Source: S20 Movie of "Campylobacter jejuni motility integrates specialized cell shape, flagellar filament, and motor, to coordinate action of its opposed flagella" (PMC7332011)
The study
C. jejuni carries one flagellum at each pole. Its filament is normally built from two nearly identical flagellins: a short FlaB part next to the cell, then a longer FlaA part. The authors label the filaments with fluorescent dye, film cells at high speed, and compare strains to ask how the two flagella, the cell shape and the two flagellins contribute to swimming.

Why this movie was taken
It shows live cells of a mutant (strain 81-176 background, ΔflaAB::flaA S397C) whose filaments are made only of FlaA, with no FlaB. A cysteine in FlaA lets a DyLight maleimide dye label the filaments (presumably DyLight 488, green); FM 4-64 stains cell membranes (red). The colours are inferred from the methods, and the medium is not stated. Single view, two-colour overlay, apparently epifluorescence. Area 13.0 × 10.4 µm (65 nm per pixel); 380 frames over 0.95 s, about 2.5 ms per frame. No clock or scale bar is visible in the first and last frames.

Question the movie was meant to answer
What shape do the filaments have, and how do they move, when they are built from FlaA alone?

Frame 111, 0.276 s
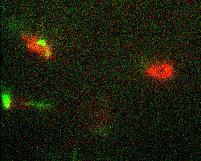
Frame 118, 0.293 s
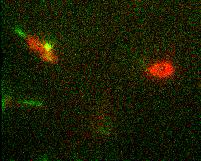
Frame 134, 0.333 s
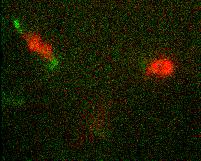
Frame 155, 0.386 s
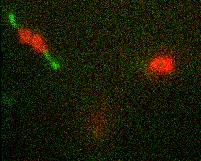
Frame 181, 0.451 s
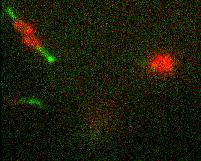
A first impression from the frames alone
The free filament swings about five times more slowly than the same filament turns when wrapped. The notes put the wrapped filament at about 50-60 Hz, but after unwrapping it swings over about 50 ms (near 10 Hz if that is half a turn) and then stops. A filament turning close to the body should meet at least as much drag as a free one, so drag alone does not predict a slower free filament. The motor may have entered a low-torque state (fewer engaged stators, lower ion-motive force or a slow stop). Alternatively the motor is locked and the whole cell rolls slowly. The step from slow turning to a roughly 100 ms pause and then a restart within about 10 ms looks like spin-down and restart rather than a simple switch.

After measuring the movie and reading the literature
The "slow" free flagellum is probably spinning fast
In one cell, a flagellum that seemed to swing lazily after peeling off the body changes shape from one frame to the next, so it was probably spinning near 200 turns per second, while the slow swing keeps pace with the slow roll of the whole cell.

What could not be tested comes first: this is one unwrapping event in one cell at 400 frames/s, with no second event of this strain and no direct view of the motor.

The first reader proposed that a C. jejuni filament turning at 50-60 Hz while wrapped slows to about 10 Hz once free, perhaps because its motor loses torque. The slow swing is in the pixels. A slow filament probably is not.

I registered the frames to the cell body. Wrapped, the leading filament sweeps across the body at 59 Hz before unwrapping and 53 Hz after rewrapping. Between frames 137 and 191 its mean position swings at about 11 Hz. In consecutive frames, however, the tip flips direction every frame, which the sparse sheet hides. Pixel spectra peak at 189-196 Hz in this filament and more weakly at 181-196 Hz in the opposite one, with no excess in four control regions. Odd-minus-even images reverse sign along the filament, as a helix at opposite phases would; this passes a permutation test in 2 of 2 windows (p=0.0015, 0.0035).

Several results count against me. The opposite filament fails that test in 2 of 2 windows (p=0.107, 0.0505). A control region reaches p=0.043 and 0.012, so the null is permissive. Summed body brightness and whole-field means also carry 200 Hz power beside a 100 Hz flicker, although mean-subtracted body pixels do not. A second cell at the left edge gives nothing clear. The filament's weak phase at the last swing would suit rolling with the body. The rate is aliased, and flutter is possible. I put a fast filament at about 75%.

The slow swing has a period similar to the roll of the helical body, whose wave travels opposite to that in both wrapped runs. I infer, without a test, that two opposed filaments nearly cancel, so the cell only rolls and creeps. Some creep may be drift, since the neighbour moves about 9 pixels.

In S1 the free filament turns at 110 Hz and the wrapped one at 92 Hz (1 cell). In S9 the free active filament reads 130-150 Hz beside a 50 Hz body signal, and the paralysed one moves slowly or at the body rate (1 cell). Neither shows a slow active filament; neither shows 200 Hz.

The paper, the only one I opened, says wrapped and free filaments turn at about the same rate, about 100 Hz, and uses S20 only for filament straightness. Fig 2 shows wild-type switching. Six searches gave no abstract reporting a slow free filament.

The pause at frames 205-235 remains: no fast signal in the south-east filament, no body roll, then a restart near 57-76 Hz. A real stop and a blurred balance of motors are both open.

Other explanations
(1) Low-torque motor, stator loss or low ion-motive force: needs a truly slow filament; against it, the alternation. For it: nothing measured beyond the slow mean position. Not tested by ion-motive force or mutants. About 8%. (2) Locked motors and rigid cell roll: for it, filament and body share the slow period; against it, the alternation, and a force- and torque-free cell cannot roll rigidly without flow (established physics); some flow or stage motion is suggested by the neighbour's drift. About 7%. (3) Camera/codec alternation or lamp flicker: for it, 200 Hz in summed body brightness and whole-field means; against it, no such excess in mean-subtracted body, neighbour or background pixels, sign reversal along the filament, and SE and NW episodes at different times. About 10%. (4) Fast bending flutter rather than rotation: not excluded, and would still mean an active motor. (5) Contact with glass: not testable. For the pause at 205-235, a real stop (no near-200 Hz SE signal in 2 of 2 windows, no body roll) and exactly balanced rotation blurred by exposure are both open.

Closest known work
PMC7332011 is the only paper opened: same movie; free and wrapped filaments at about the same rate, about 100 Hz, and switch-halt-rewrap. Different: no S20 rate, no near-200 Hz value, no 11 Hz roll. Left as new: only the correction that this movie's slow swing is not the filament's own rate, and a possible near-200 Hz free filament. Seen as abstracts only, not opened: PMC5711944, PMC9765564, PMC9021275 (push/pull/wrap modes, stators, a model with motor pauses, one-pole bundles) and PMC12820085 (wrapping in confinement).

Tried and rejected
Centroid, width and brightness series: mixed with 100 Hz flicker and 200 Hz brightness power, so replaced by ROI-mean-subtracted pixel spectra. Filament travelling-wave phase, to tell locked from counter-rotating: undecided, filament too short and straight; the little phase seen at the last swing (peak 195 near the base, 190 at the tip) runs against the body wave, which would favour same-sense rolling of filament and body. Left-edge cell: negative in 4 windows, but not body-registered. Pause: SE negative (p=0.38, 0.40); NW p=0.001 in 220-235 without a peak (1.3x), not claimed. In S9 the region of the paralysed filament had one weak 140 Hz entry (1.6x).

